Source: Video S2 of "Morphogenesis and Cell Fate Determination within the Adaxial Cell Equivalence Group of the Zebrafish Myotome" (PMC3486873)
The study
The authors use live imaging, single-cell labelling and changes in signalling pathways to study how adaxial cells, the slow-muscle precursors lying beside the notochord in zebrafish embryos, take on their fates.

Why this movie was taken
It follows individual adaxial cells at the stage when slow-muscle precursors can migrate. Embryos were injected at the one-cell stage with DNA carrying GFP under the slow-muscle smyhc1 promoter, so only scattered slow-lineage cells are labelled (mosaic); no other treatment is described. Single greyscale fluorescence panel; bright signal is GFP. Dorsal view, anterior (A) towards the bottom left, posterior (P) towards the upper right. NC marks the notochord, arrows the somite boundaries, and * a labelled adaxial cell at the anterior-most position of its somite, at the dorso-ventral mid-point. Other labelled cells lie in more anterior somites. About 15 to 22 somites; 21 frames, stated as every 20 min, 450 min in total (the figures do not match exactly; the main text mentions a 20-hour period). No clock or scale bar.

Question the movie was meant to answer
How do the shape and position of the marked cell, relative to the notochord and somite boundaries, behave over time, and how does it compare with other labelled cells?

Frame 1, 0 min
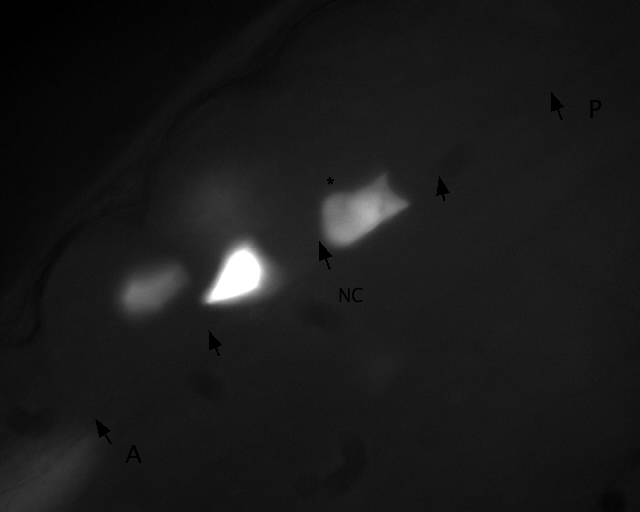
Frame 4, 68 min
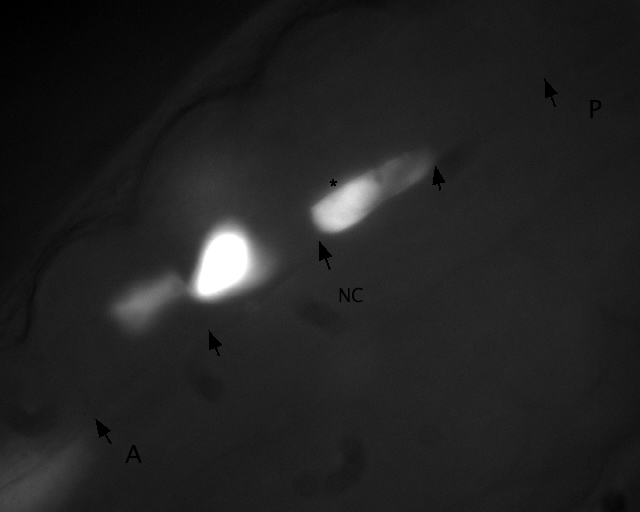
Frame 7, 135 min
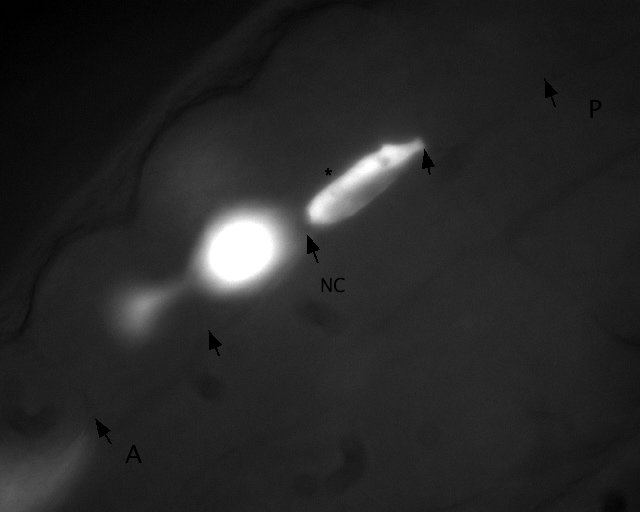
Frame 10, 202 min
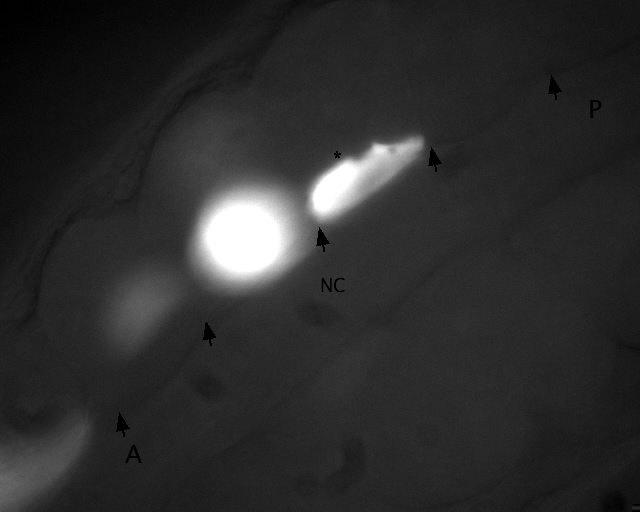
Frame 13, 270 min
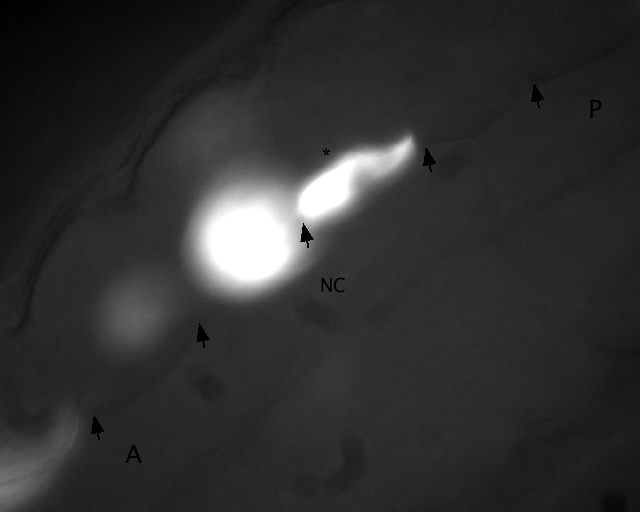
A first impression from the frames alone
The GFP-free spot repeatedly lies beside the cell's lateral protrusions. Seen: the dark spot sits at the base of the lateral prong at 22-45 min, under or just behind the lateral spur at 158-202 min, and just behind the lateral bumps and spike at 428-450 min. It cannot be resolved from 270 to 405 min, when the cell is blurred or saturated. The notes read it as a drifting vacuole and treated the prong, spur and spike as separate events. Inference: spot and protrusions may form one travelling unit. The spot could be a vesicle or macropinosome at a protrusion site, an organelle that positions it, or a hole where a neighbouring cell's process pushes into or through the marked cell. A hole would make the spur and spike signs of contact with unlabelled fast precursors, which matters for whether the cell is held in place or being pulled.

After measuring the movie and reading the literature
Dark bubble slides past a muscle cell's spur
In one labelled muscle-precursor cell a small GFP-free spot, most likely a vacuole, stays near the cell's side protrusions but slides past one of them, so the two are not a rigid unit, although a loose link cannot be excluded.

The marked cell is an adaxial cell, a slow-muscle precursor beside the notochord, filled with cytoplasmic GFP. The first reader saw a dark spot in it and proposed that spot and lateral protrusions form one travelling unit. Everything here rests on one spot in one cell and three protrusion episodes, sampled about every 20 min. What the spot is, and what causes the protrusions, is untested: there is no depth, dye or second label.

The spot is there. It is a compact round dip in GFP in frames 1-12 and 20-21, weak in 1, 11 and 12. It cannot be found at 270-405 min, although a sharp added spot would mostly be recovered; blur, a change of depth or loss could each explain this. That the late spot is the early one is inferred.

The spot does stay near the protrusions. In the nine frames with one, the distance is 14-35 px. Any single frame is unremarkable (13-52% of random points are as close), but only 4% of positions fixed in the cell would stay as close throughout (10%, 16% and 43% by episode). This speaks against my first reading of mere chance. It was tested after the fact, and the test does not model where protrusions form.

The pair is not rigid, at least in one of three episodes. From 135 to 202 min the spot nears the posterior end of the cell (43 to 32 px) while the spur moves away from it (35 to 42 px), so their order along the cell reverses. Eye-picked and automatic tips agree, and picking error does not remove the drift. Frames 1-3 drift by eye but not by the automatic measure. The spot is also visible at 112 min with almost no bump on the edge, and weakly at 225-248 min. At 68-90 min low bumps as high as some counted protrusions remain, so those frames decide nothing.

The best identity is a vacuole or other organelle. The nearest paper opened, PMC10713478, reports rounded EGFP-excluding vacuoles in live smyhc1:EGFP slow fibres near fibre ends and around the nucleus, in 8-day larvae. Transient protrusions are known in fast-muscle precursors (PMC2543113). What is left as new is one such spot followed in one much younger cell. A hole or dent from a neighbour is not excluded.

Video S1 cannot test this. The source passages and Figures 1, 2, 4, 5, 7, 8 and S3 show neither feature. Nothing here bears on whether the cell is held or pulled. Interest is low.

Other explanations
(a) Loosely linked pair, e.g. a vesicle or macropinosome made near protrusion sites. For: fixed-position test, 4%. Against: opposite motion in frames 7-10; spot seen with almost no bump in frame 6; per-episode values 10-43%. About 20%.
(b) Organelle that positions protrusions. Same evidence for; against, order along the axis reverses within one episode. About 5%.
(c) Hole or dent made by a neighbouring cell. For: widefield blur would give a shallow dip even for a hole. Against: round, internal, present beneath a nearly smooth edge in frame 6. Not excluded without depth data; about 10%.
(d) Nucleus. Against: much smaller than the broad dim ovals also seen (frames 12 and 21). About 3%.
(e) Dust, display or compression artefact. Against: moves with the cell. Below 2%.
(f) Shared geometry: both lie in the posterior half, often where the thick body meets the thin process (by eye). Compatible with the best explanation; it could also give the 4% result, as the null does not model where protrusions form.
Identity and coupling are separate questions, so these do not sum to one.

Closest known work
PMC10713478 (opened), nearest: live smyhc1:EGFP slow fibres contain rounded or oblate EGFP-excluding vacuoles near fibre ends and around the nucleus, often clustered laterally. Same promoter, lineage and kind of spot; differs in being 8 dpf fibres, confocal, with no tracking and no protrusions. Left as new: one such spot in one 15-22-somite precursor followed over hours.
PMC2543113 (opened at passages): zebrafish fast-muscle precursors extend and retract short protrusions in all directions, then elongate by protrusion extension and filling. Differs in cell type; no vacuoles in the passages returned.
PMC3486873 (source, opened): same cell, neither feature described.

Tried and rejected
Hessian blob detection failed on sloped brightness, missing spots plain to the eye. Automatic edge peaks merged the neighbour cell and picked threshold-dependent bumps; they also marked low peaks in frames 4, 5, 11 and 12. A check crashed after frame 12; rerun in a check. Edge sharpness was contaminated by drawn arrows. Two claims of my first draft were withdrawn after a check: that closeness is no better than chance, and that frames 4-5 are free of protrusions.

